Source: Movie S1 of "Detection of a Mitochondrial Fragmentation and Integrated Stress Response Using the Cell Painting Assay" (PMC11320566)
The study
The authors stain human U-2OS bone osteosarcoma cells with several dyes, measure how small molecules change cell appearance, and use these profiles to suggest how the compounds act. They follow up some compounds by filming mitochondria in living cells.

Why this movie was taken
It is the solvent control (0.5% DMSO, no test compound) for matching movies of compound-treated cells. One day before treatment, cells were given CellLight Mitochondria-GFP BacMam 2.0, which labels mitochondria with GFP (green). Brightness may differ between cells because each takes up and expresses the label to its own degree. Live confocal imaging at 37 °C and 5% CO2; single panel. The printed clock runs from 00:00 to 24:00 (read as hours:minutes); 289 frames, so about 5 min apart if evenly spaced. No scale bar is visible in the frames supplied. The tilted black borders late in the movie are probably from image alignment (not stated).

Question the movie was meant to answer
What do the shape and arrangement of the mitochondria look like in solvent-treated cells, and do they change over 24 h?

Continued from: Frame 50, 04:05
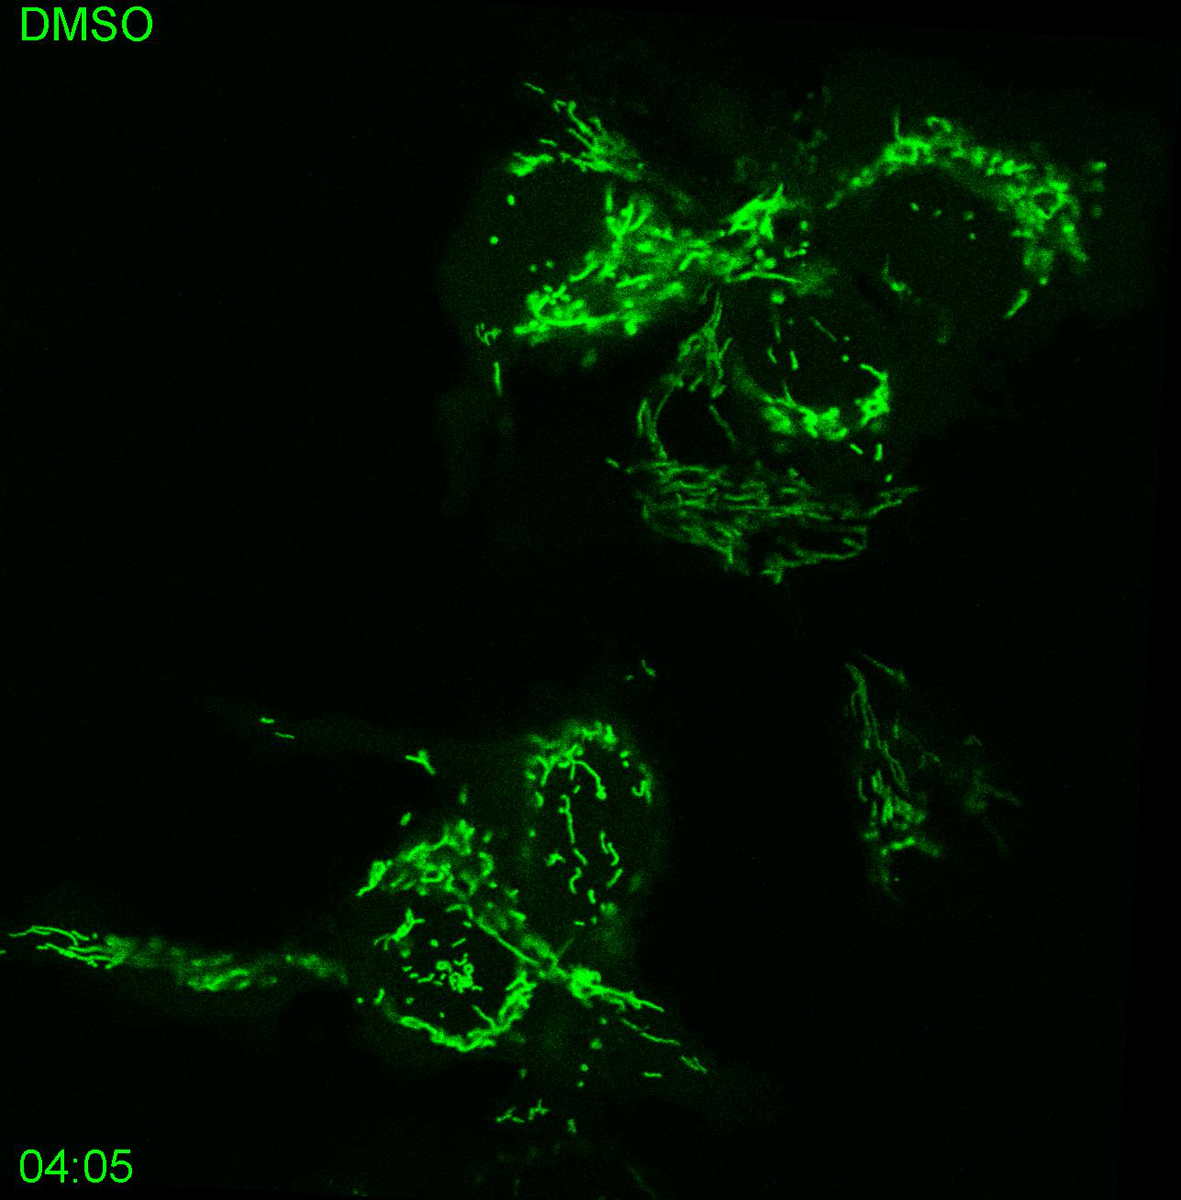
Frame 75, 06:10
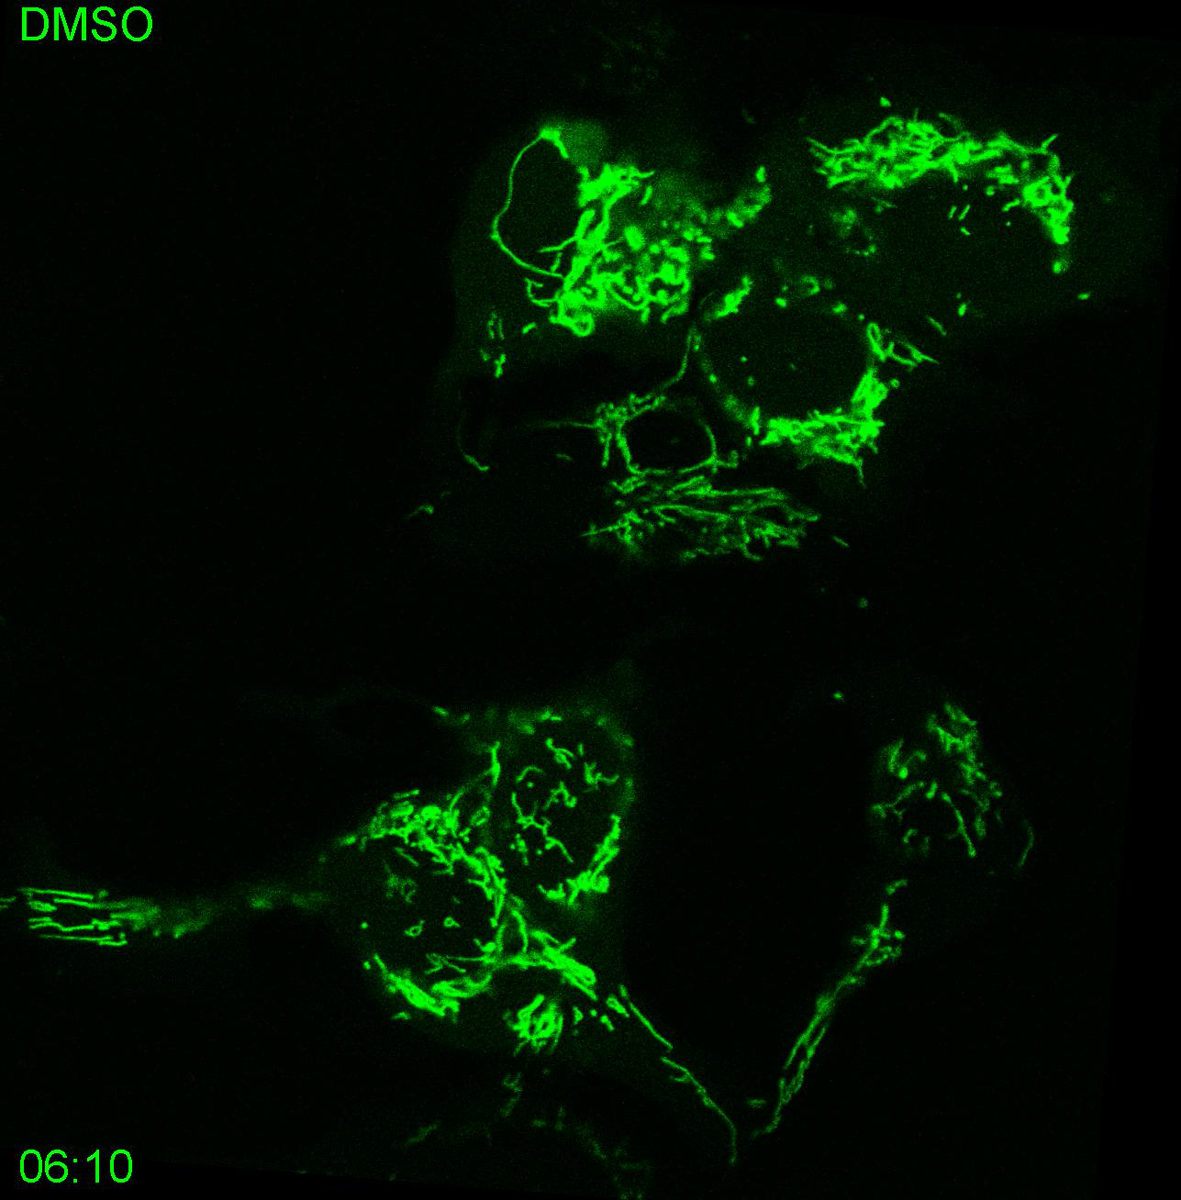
The cells are sending mitochondria into long, narrow processes and around nuclei as extended tubules, which needs fusion to keep pace with fission and is the opposite of progressive fragmentation. The far-right pair shows the largest change: the lower cell's tubules trail away from its body from about 05:10 and form a tail of parallel strands by 05:50, probably along bundled microtubules. By 06:10 a nearly empty stretch of dim cytoplasm separates this tail from a compact cluster in the upper cell. In the lower group, the downward bundle noted at 04:05 persists, thickens by 05:10, then thins to a file of long mitochondria.

The upper left cell's second cluster rejoins the main mass by 05:30, so it was another excursion. At 06:10 one thin, apparently continuous tubule skirts its nucleus; it could have formed by fusion and stretching or entered the focal plane. The central cell rings its small clear space with similar tubules, while its right-hand neighbour's crescent sprouts branches. Longer, branched tubules over the lower nuclei further weaken the fragmentation reading.

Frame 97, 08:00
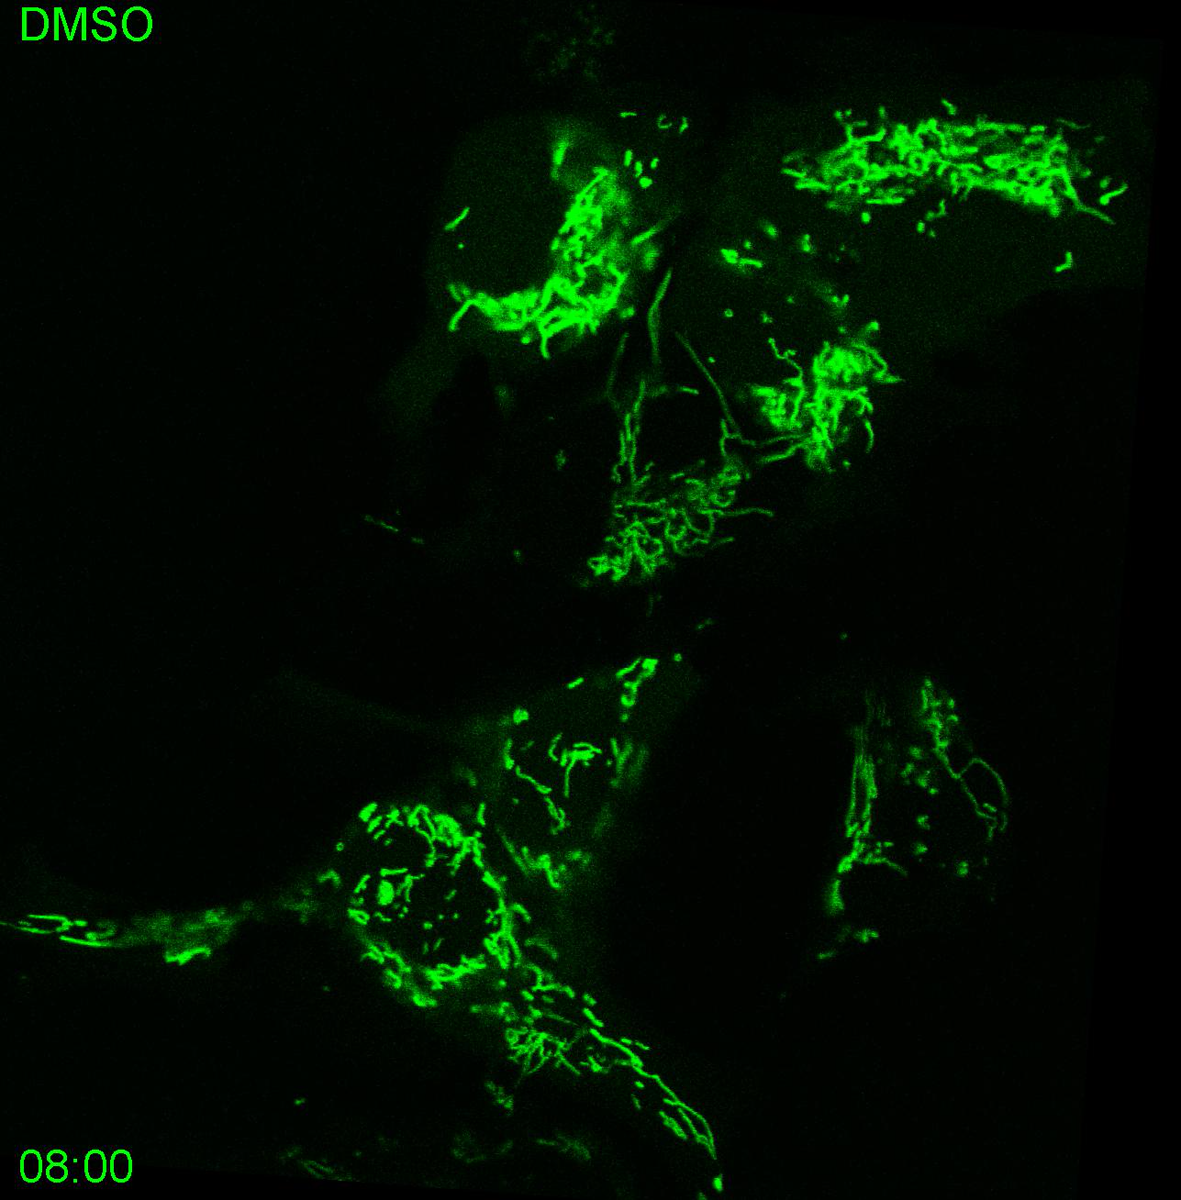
The cells are pulling mitochondria back from some outlying sites while supplying others, so the network under DMSO is still being repositioned rather than dismantled. The lower far-right cell empties its tail: the strands shorten from 06:30 and by 07:05 lie mostly in the body, probably through process retraction and perhaps dynein-driven transport. The upper left cell loses the thin perinuclear tubule by 06:30, whether by fission, recoil or leaving focus, and then gathers its mass into a bright crescent under the nucleus.

The central cell's parallel fan becomes a curlier mesh by 07:25, as if tension or microtubule alignment had relaxed there. By 08:00 it sends long tubules past its small clear space into the gap between its upper neighbours, probably following a new protrusion. The right-hand neighbour's crescent compacts.

In the lower group, the downward process refills with several lanes of mitochondria from 06:45, and the right-hand cell tapers upward with mitochondria near its tip. Short rods now ring the left-hand nucleus, possibly through local fission or sectioning, but long tubules persist nearby.

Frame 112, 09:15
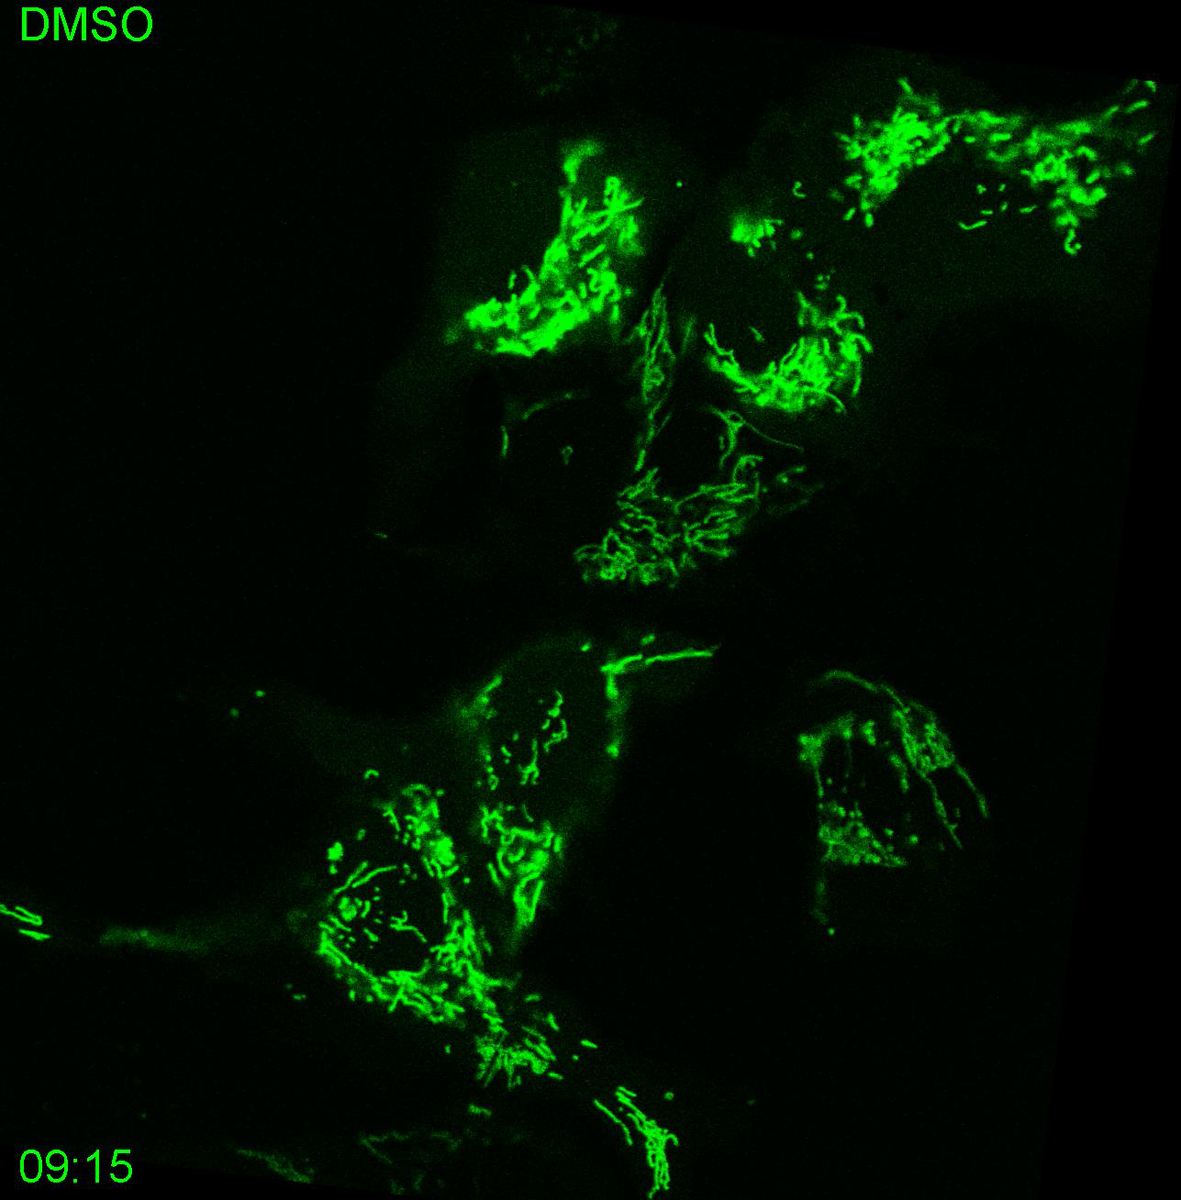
The cells continue to move mitochondria between body and processes, with tubular form still preserved under DMSO. The right-hand neighbour of the central cell extends its mass beneath the nucleus from about 08:25 and holds a smooth cup by 09:15, while a separate cluster persists across the nucleus. The far upper right cell stretches its band outward, then thins it in the middle, leaving two clusters joined by a narrow bridge. Opposing pulls along microtubules could do this as the cell spreads. The central cell maintains its tubules in the gap between its upper neighbours, so this extension has outlasted the earlier excursions.

In the lower group, the left-hand process loses sharp tubules along its middle and the downward process becomes sparse near the body, probably through transport, though blur suggests the former partly left focus. The right-hand cell sends a long, straight mitochondrion into a sideways tip from 09:00. The far-right pair loses its parallel strands and arches tubules over its upper edge, while shorter pieces and dots gather inside; these alone do not establish fragmentation.

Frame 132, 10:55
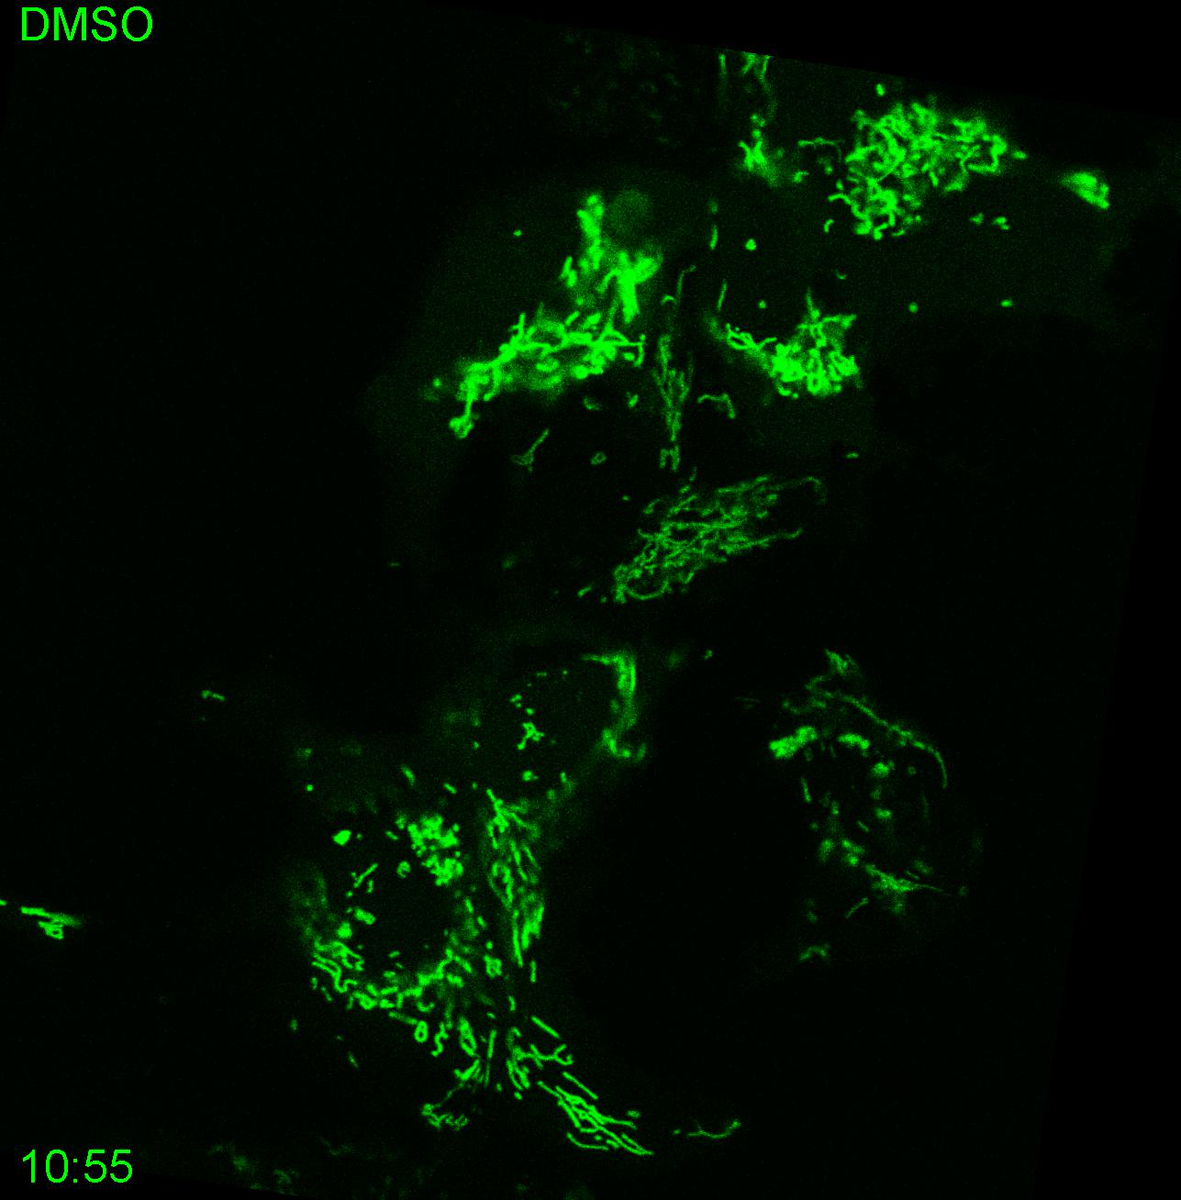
The cells keep extending and withdrawing mitochondria-bearing regions under DMSO. The central cell shows one full cycle: tubules reach sideways at 09:30, merge into a long, parallel-stranded point by 10:05–10:20, then shorten into an oblique band by 10:55. This is probably a protrusion extending and retracting along with its microtubules. The tubules between its upper neighbours persist, though their visible link to the main network is lost.

The far upper right cell loses its bridge as most mitochondria gather into one rounded mass, leaving a small outlying cluster. The upper left cell's mass thins and loosens; the round patch of diffuse GFP beside it could be a micronucleus or a cytoplasmic swelling.

In the lower group, the downward process refills with parallel lanes by 09:50, and the right-hand cell withdraws mitochondria from its sideways tip. Rounder pieces gather beside the left-hand nucleus. The far-right pair now mixes dots and short pieces with the tubules along its upper edge, suggesting local fission or defocus, while long tubules nearby argue against general fragmentation.

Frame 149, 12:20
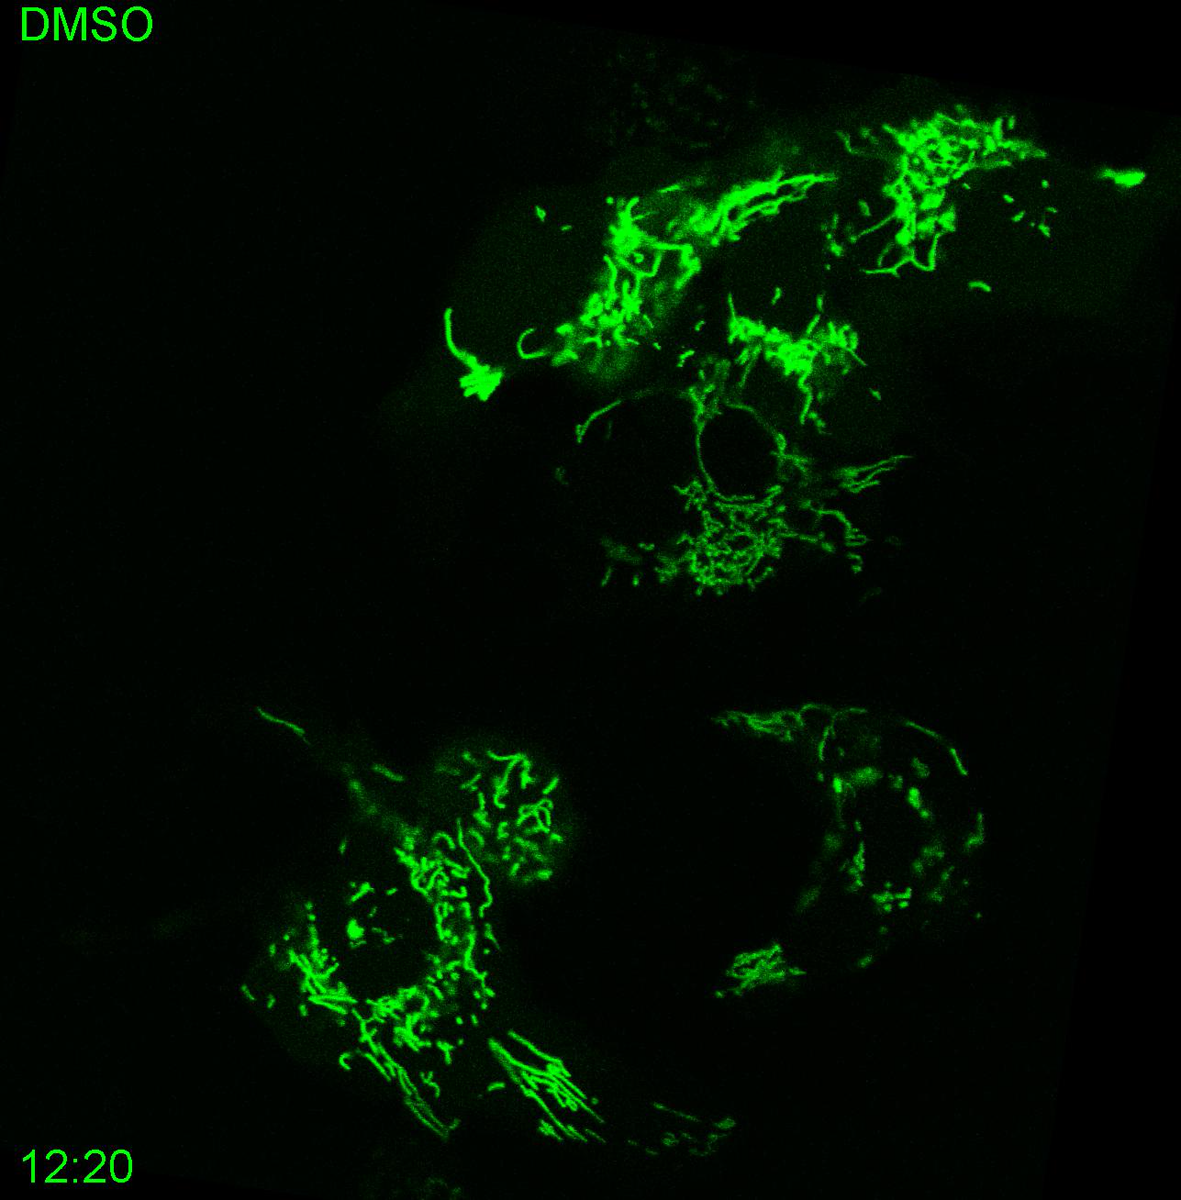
The right-hand cell of the lower group rounds up abruptly, most likely to divide. It holds its upward taper through 12:10; by 12:15 the taper is drawn in and the mitochondria close over the nuclear area, and by 12:20 short, curved mitochondria fill a compact disc with no nuclear exclusion. Lost exclusion fits nuclear envelope breakdown, and in other mammalian cells CDK1–cyclin B promotes DRP1 recruitment and the network fragments in mitosis [PMC8595210]. Without a DNA marker, recoil after the tip detached remains possible, but neither reading makes these pieces evidence of DMSO-induced fragmentation.

The central cell restores the visible link lost earlier: tubules run down both sides of its small clear space from 11:50 and nearly enclose it by 12:20. Another curved tubule skirts a wider clear area beside it, which is more likely the nucleus. The upper left cell extends a long bundle of tubules toward the far upper right cell from 11:50, leaving a cluster at its opposite end, as expected if the cell elongated. Its round patch of diffuse GFP is no longer visible by 12:05, leaving its identity unresolved.

The left-hand lower process loses its end cluster, while aligned tubules fill a new downward tract. Long tubules still dominate most cells.

